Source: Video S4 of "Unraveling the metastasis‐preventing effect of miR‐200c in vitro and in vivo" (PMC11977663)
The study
The authors change the level of the microRNA miR-200c in human breast cancer cell lines and study metastasis in mice and cell migration in several culture assays.

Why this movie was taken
It is part of the scratch assays. MCF7 cells (epithelial, Luminal A) with miR-200c knocked out using TALENs were grown to 100% confluence and scratched to make a free area. Nuclei are stained with siR-DNA (white/grey) and filmed on a confocal microscope with a 10× objective, one frame every 5 min, from 14 to 24 h after the scratch. Cells were tracked with the Fiji plug-in TrackMate; yellow lines are the trajectories. The red circles are not explained, but are probably TrackMate's detected spots. Single panel; no clock or scale bar is printed. The black strip at the bottom of the last frame is not explained.

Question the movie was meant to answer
How do individual miR-200c knockout cells move after a scratch, how straight are their paths, and do they enter the free area?

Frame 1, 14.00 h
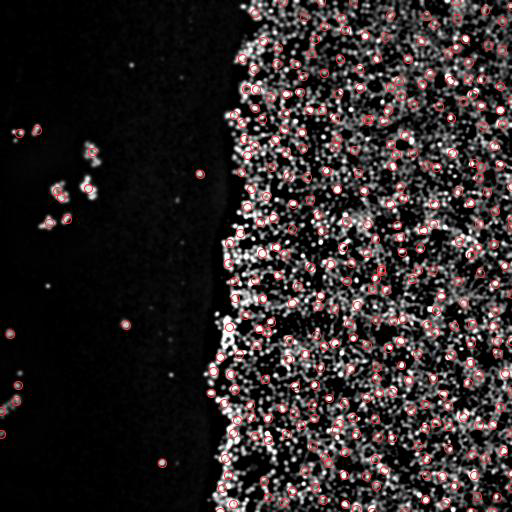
This is a sheet of MCF7 breast cancer cells facing free space opened by a scratch, and siR-DNA in the nuclei marks where each cell body sits but not its membrane, protrusions or junctions. In epithelia generally, losing neighbours on one side lets margin cells extend lamellipodia and pull on substrate, while cadherin junctions pass that pull to the rows behind, so the sheet advances together. From other work, miR-200c can support this cohesive state by repressing ZEB1 and ZEB2, which silence E-cadherin. In earlier MCF7 knockout clones made with TALENs, however, E-cadherin was unchanged and ZEB1/2 were not activated; filamins A and B rose and the cells migrated farther and faster (PMC5931999). The likelier expectation is therefore faster movement through a changed cytoskeleton, in a sheet that still holds together.

At 14 h the cells still form a crowded sheet, with nuclei packed up to an uneven margin. Small bulges and brighter nuclear clusters along the edge could reflect uneven advance, crowding or simply the original cut. A few single nuclei and small clumps lie out in the free area, well separated from the sheet; they are probably cells left or resettled after scratching, though earlier migration cannot be excluded. No trajectories exist yet, so motion is unknown, and the circles pick out only some of the nuclei, so the tracks will sample the population.

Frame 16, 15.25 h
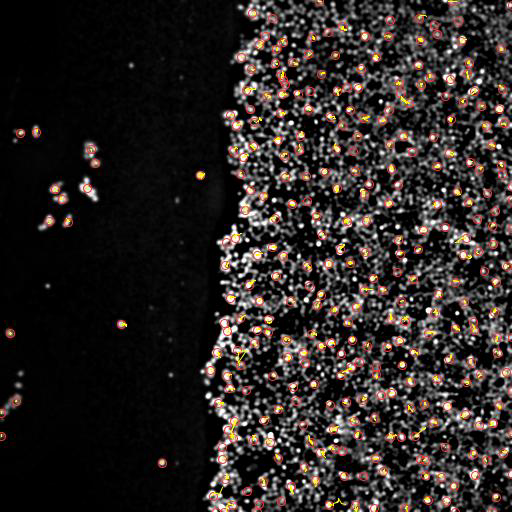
The sheet has begun to creep into the free area, slowly and as one body: over 75 min nuclei at the margin shift outward by about half a nuclear diameter, least at the topmost stretch, and none is seen breaking away. Margin cells are probably pulling on the substrate while still held by their neighbours, so the sheet remains cohesive without miR-200c.

The cells behind already take part. Many jostle and zigzag, but on average they shift the same way, with most nuclei as far as about 14 rows back moving outward at more than half the pace of the margin; only farther in do directions become largely mixed. The few long or V-shaped tracks inside the sheet and near its edge appear abruptly and are probably links between neighbouring nuclei, not fast runs.

Of the isolated cells, one drifts slightly away from the sheet, another wobbles near its starting point and a third barely moves, so free space alone does not make them migrate persistently. Nuclei within the clumps rearrange slightly but stay together, suggesting that adhesion persists.

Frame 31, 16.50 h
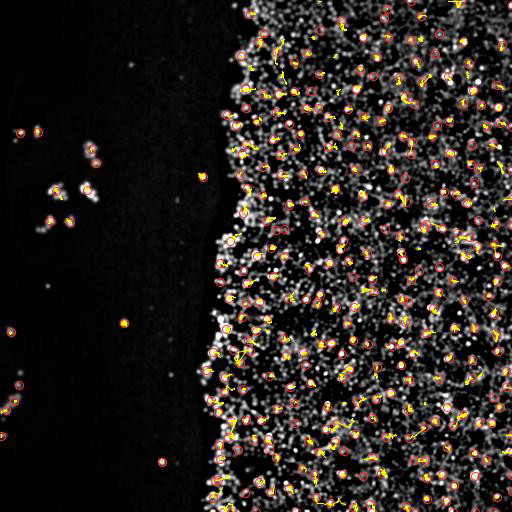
The sheet keeps creeping outward, and the movement is now clearest as a gradient. At the margin nuclei gain roughly half a nuclear diameter, while the uppermost edge advances less. Movement falls off only gradually behind it: at 10 to 14 rows back about three quarters of nuclei still move outward, at a little over half the margin's pace, and only beyond roughly 20 rows do cells merely shuffle in mixed directions. This fits margin cells crawling and pulling on neighbours through surviving junctions, although followers may crawl themselves and crowding pressure from behind could contribute; nuclei alone cannot separate these. No tracked margin cell breaks away.

The isolated cell that had drifted away from the sheet has turned back, and the one nearest the margin also shifts slightly toward the sheet, while a third stays put. Two reversible drifts do not show attraction; more likely, these cells lack stable polarity. In one small clump, two nuclei draw closer together, consistent with continued cell–cell adhesion.

The V-shaped track near the margin has not lengthened coherently, which supports a linking error.

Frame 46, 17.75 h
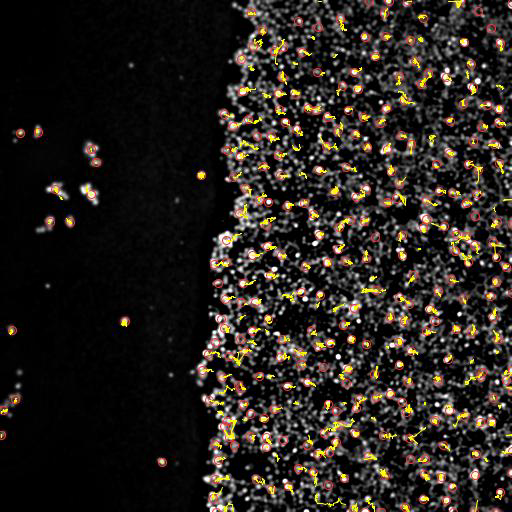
The sheet is still spreading as a connected front, and the moving zone now reaches deeper than before. Margin nuclei moved outward by a little over half a nuclear diameter in 75 min, most strongly along the middle stretch, and cells 10 to 14 rows back covered about 70% of that distance, with more than four fifths of them heading outward. Even around 20 rows in, a weaker outward shift remains; beyond that, directions mix. The outline of the uppermost edge and lowest corner hardly advanced. Neighbours keeping pace suggests that forces still pass between miR-200c knockout cells, probably through remaining junctions. Relief of crowding toward the open side, or active crawling by the followers, could give the same gradient. The margin's pace is only slightly higher than before, with no sign of a switch to fast, individual escape.

The isolated cells again shift only slightly: the one nearest the margin moves slightly away, reversing its earlier drift, which supports weak polarity rather than attraction to the sheet. One clump loosens a little but stays joined.

A long horizontal track inside the sheet runs back and forth over the same place, more likely spot-linking between neighbours than a cell run.

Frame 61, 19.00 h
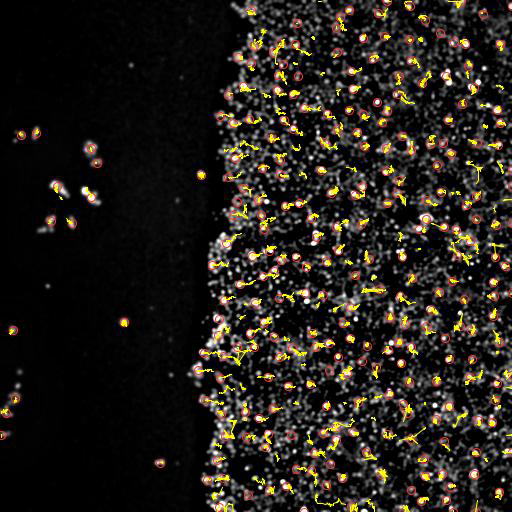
The sheet keeps spreading as a connected front, while the following zone becomes shallower: margin nuclei still gain about half a nuclear diameter, but cells 10 to 14 rows back move only a third as far. The largest single step is taken by the foremost cell of the lower-middle bulge, which gains most of an ordinary nuclear diameter and leaves a nearly straight outward track. Its nucleus, and that of a cell just behind it, is diffuse and about twice as wide as those of its neighbours, so the leader may be an unusually large or flattened cell. It does not pull ahead alone: the middle margin above it advances as well, and parts of the upper margin that had lagged creep forward. Local traction or release of crowding probably varies along the edge, with neighbours still holding leading cells back; no tracked cell detaches.

The isolated cells remain poor migrants: the nearest to the margin is almost stationary, and the lowest drifts only slightly away. The clumps reshape slightly but stay together.

Many trails no longer end in a detected nucleus, so they record earlier motion or lost links. Apparent straightness therefore rests partly on fragments.

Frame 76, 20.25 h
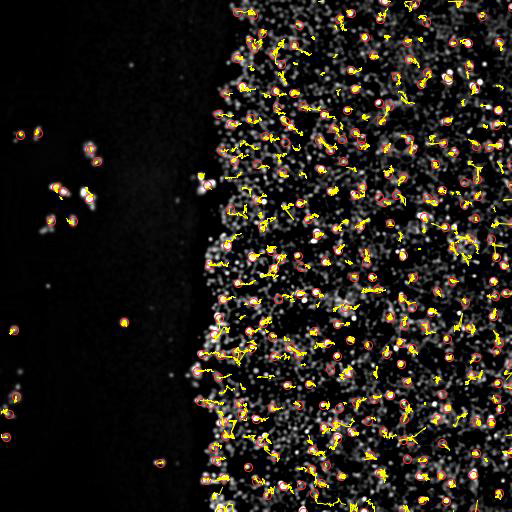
The whole margin slows. Its nuclei gain only about a third of a nuclear diameter in 75 min, roughly a third less than before, and the foremost cell of the lower-middle bulge nearly stops. The advance is still connected: margin cells just below that leader, in the stretch above and along the upper edge gain up to about half a diameter, and cells up to some 14 rows back keep moving outward at about two thirds of the margin's pace. A shared slowdown fits mechanically linked neighbours better than cells crawling independently, although any factor affecting the whole culture could also slow them together.

A bright clump of a few nuclei now sits against the isolated cell nearest the margin. It appeared between 19.92 and 20.00 h, with no matching gap in the sheet and no track leading to it, far too abruptly for crawling at this pace; it was first seen as two groups that closed up within minutes. It is probably a floating clump, perhaps shed elsewhere in the culture, that settled here. This favours resettling as one source of the free-area cells; it is not evidence of escape.

The other isolated cells barely move; one clump turns but stays together.

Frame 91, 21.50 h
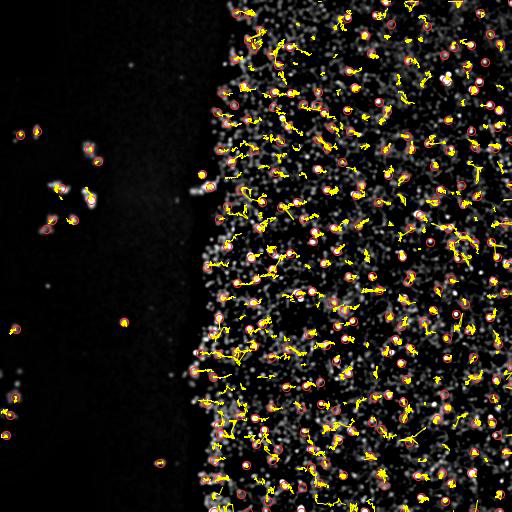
The sheet picks up again after its slowdown. Margin nuclei gain about half a nuclear diameter, and the foremost cell of the lower-middle bulge, nearly stopped before, moves outward by a similar amount. The recovery runs deep: about four fifths of cells 10 to 14 rows back also move outward, covering roughly three quarters of the margin's distance. Margin and followers speeding up together fits forces shared through surviving junctions, though release of crowding or crawling by the followers remains possible. No tracked cell pulls free. The track just below the leader switches between neighbouring nuclei, so that cell's own progress cannot be read from it.

The newly settled clump stays in place and lengthens gradually by about 40%, roughly parallel to the direction of advance and mostly before 21.1 h, with dimmer nuclei pointing into the free area. It has probably attached and begun to spread; a floating clump would more likely drift. The neighbouring isolated cell separates from it slightly, so contact did not lead to stable joining.

The other isolated cells hardly move. A new looped track just behind the margin appears abruptly and is probably a linking error.

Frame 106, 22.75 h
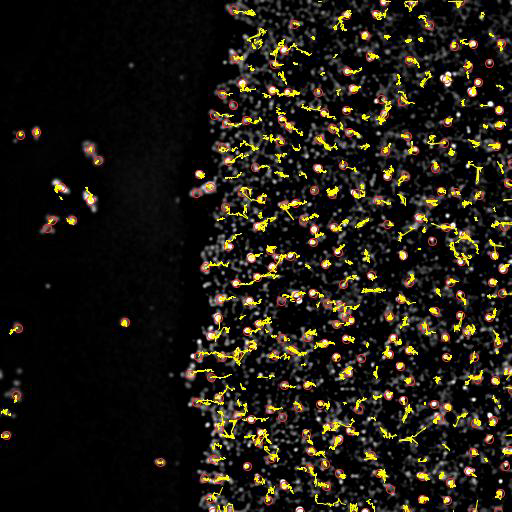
The sheet slows a second time, to its lowest pace so far: margin nuclei gain only about a quarter of a nuclear diameter in 75 min. The slowdown is uneven. The lower-middle bulge still advances, with its foremost cell moving outward by over half a diameter, whereas parts of the middle margin and the lower stretch nearly stop. The neighbour just above the leader moves mainly along the margin. The cell below seems to jump outward, but an untracked nucleus already lay there, so its track probably switched nuclei.

Cells up to about 10 rows behind the margin move about as far as the edge, so the edge cells are not pulling away from their followers. Surviving junctions or crowding relief could both explain this. Beyond about 14 rows, outward movement has almost ceased and cells jostle, so the zone that follows the edge has shrunk.

The recently settled clump keeps its position and elongated form, supporting attachment. The isolated cell beside it drifts slightly farther into the free area without joining. Other isolated cells barely move; two clumps change shape but stay together.

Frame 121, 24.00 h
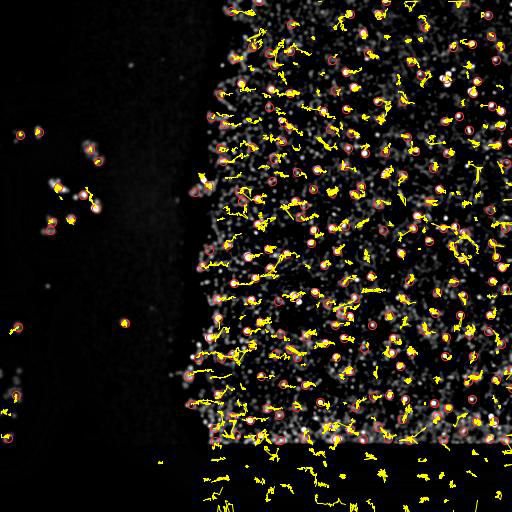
The sheet ends the recording still advancing as a connected front, at the same reduced pace. The foremost cell of the lower-middle bulge barely moved, while the cell just below it and several along the upper and middle margin gained up to about half a nuclear diameter, so stop-and-go advance persists. That foremost cell has covered about five ordinary nuclear diameters in 10 h, or two to three of its own enlarged nucleus. No tracked cell detaches, which suggests that cohesion survives without miR-200c.

The isolated cell beside the settled clump turned back and now appears to touch it, so the earlier separation was reversible. The single cell farthest from the sheet keeps edging toward it, about two nuclear diameters since 15.25 h, so not every isolated cell lacks a steady direction. Farther out, one clump opened between 22.8 and 23.3 h: a bright nucleus, with a small dim body attached, moved off from its partners. Both bright nuclei were already distinct lobes of the clump beforehand, so this is loosening of contacts rather than division.

The lowest part of the sheet did not die or leave: its nuclei vanish only in the final frame, behind a straight border, probably from an incomplete image.

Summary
MCF7 cells at a scratch margin advance as a connected sheet: edge cells probably crawl into free space while surviving junctions restrain them and link them to the rows behind. At 14 h the sheet was crowded and faced an almost empty area with a few isolated cells and clumps. From the start margin nuclei crept outward by about half a nuclear diameter per 75 min, and most cells as far as about 14 rows back moved with them, deepest at 16.5–17.75 h; beyond about 20 rows cells mostly jostled. The whole margin slowed at 19–20.25 h, recovered, and slowed again after 21.5 h. The edge gained about three to four nuclear diameters in 10 h on average and the foremost cell about five; no tracked cell broke away. Most isolated cells stayed near their starting points, but one edged steadily toward the sheet by about two diameters. A clump appeared in the free area between 19.92 and 20.00 h, probably by settling. Junctions and protrusions are not stained, so cohesion is inferred. It agrees with unchanged E-cadherin in earlier MCF7 knockout clones (PMC5931999), but relief of crowding could contribute to the gradient.

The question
Largely answered for this field. Knockout cells enter the free area as a slow front, and the gap stays largely open at 24 h. Over 3.75 h, net distance divided by path length is about 0.8 at the margin, 0.55 at 5–14 rows and 0.3 deep in the sheet. The printed tracks are often fragments, and some V-shaped or looped ones are probably linking errors. The field is the same as in the study's untracked film labelled knockout (Video S3), which removes the doubt about the file. In two wild-type fields (Videos S1 and S2) the margin also advances as a sheet, but at roughly 60–80% of this pace; in the one where straightness was measured, margin paths are equally straight. The main difference lies behind the edge: at 9–14 rows knockout cells still move outward at about 60% of the margin's pace, wild-type cells at about 15%. With one knockout and two wild-type fields, the latter slightly denser where measured, this suggests an effect of miR-200c loss but does not prove it.

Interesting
1. Knockout cells follow the edge from much deeper in the sheet than wild-type cells (whole film). Loss of miR-200c may make the followers themselves more motile, or let force travel farther; raised filamin in such cells (PMC5931999) would be one candidate. Moderate confidence in the difference, low in its cause. Test: repeat with matched density and several fields, measure traction, restore miR-200c, and lower filamin A.

2. The clump that arrived near 20 h stayed put and lengthened by about 40%, and at 24 h lies close to the advancing edge. Shed cells may reattach and seed the gap, which would inflate counts of cells that "entered". Moderate confidence. Test: image above the culture, wash after scratching, and label cells sparsely.

3. Nuclei a few rows behind the margin become more widely spaced, by about 14% in area per nucleus from 14 to 22.75 h, while spacing at the very edge hardly changes. Followers may be spreading into the ground gained. Nuclei also dim across the field, including isolated ones, so bleaching is likely and missed dim nuclei could mimic thinning. Low confidence. Test: take z-stacks with a membrane marker and a stable nuclear label, and measure cell area.

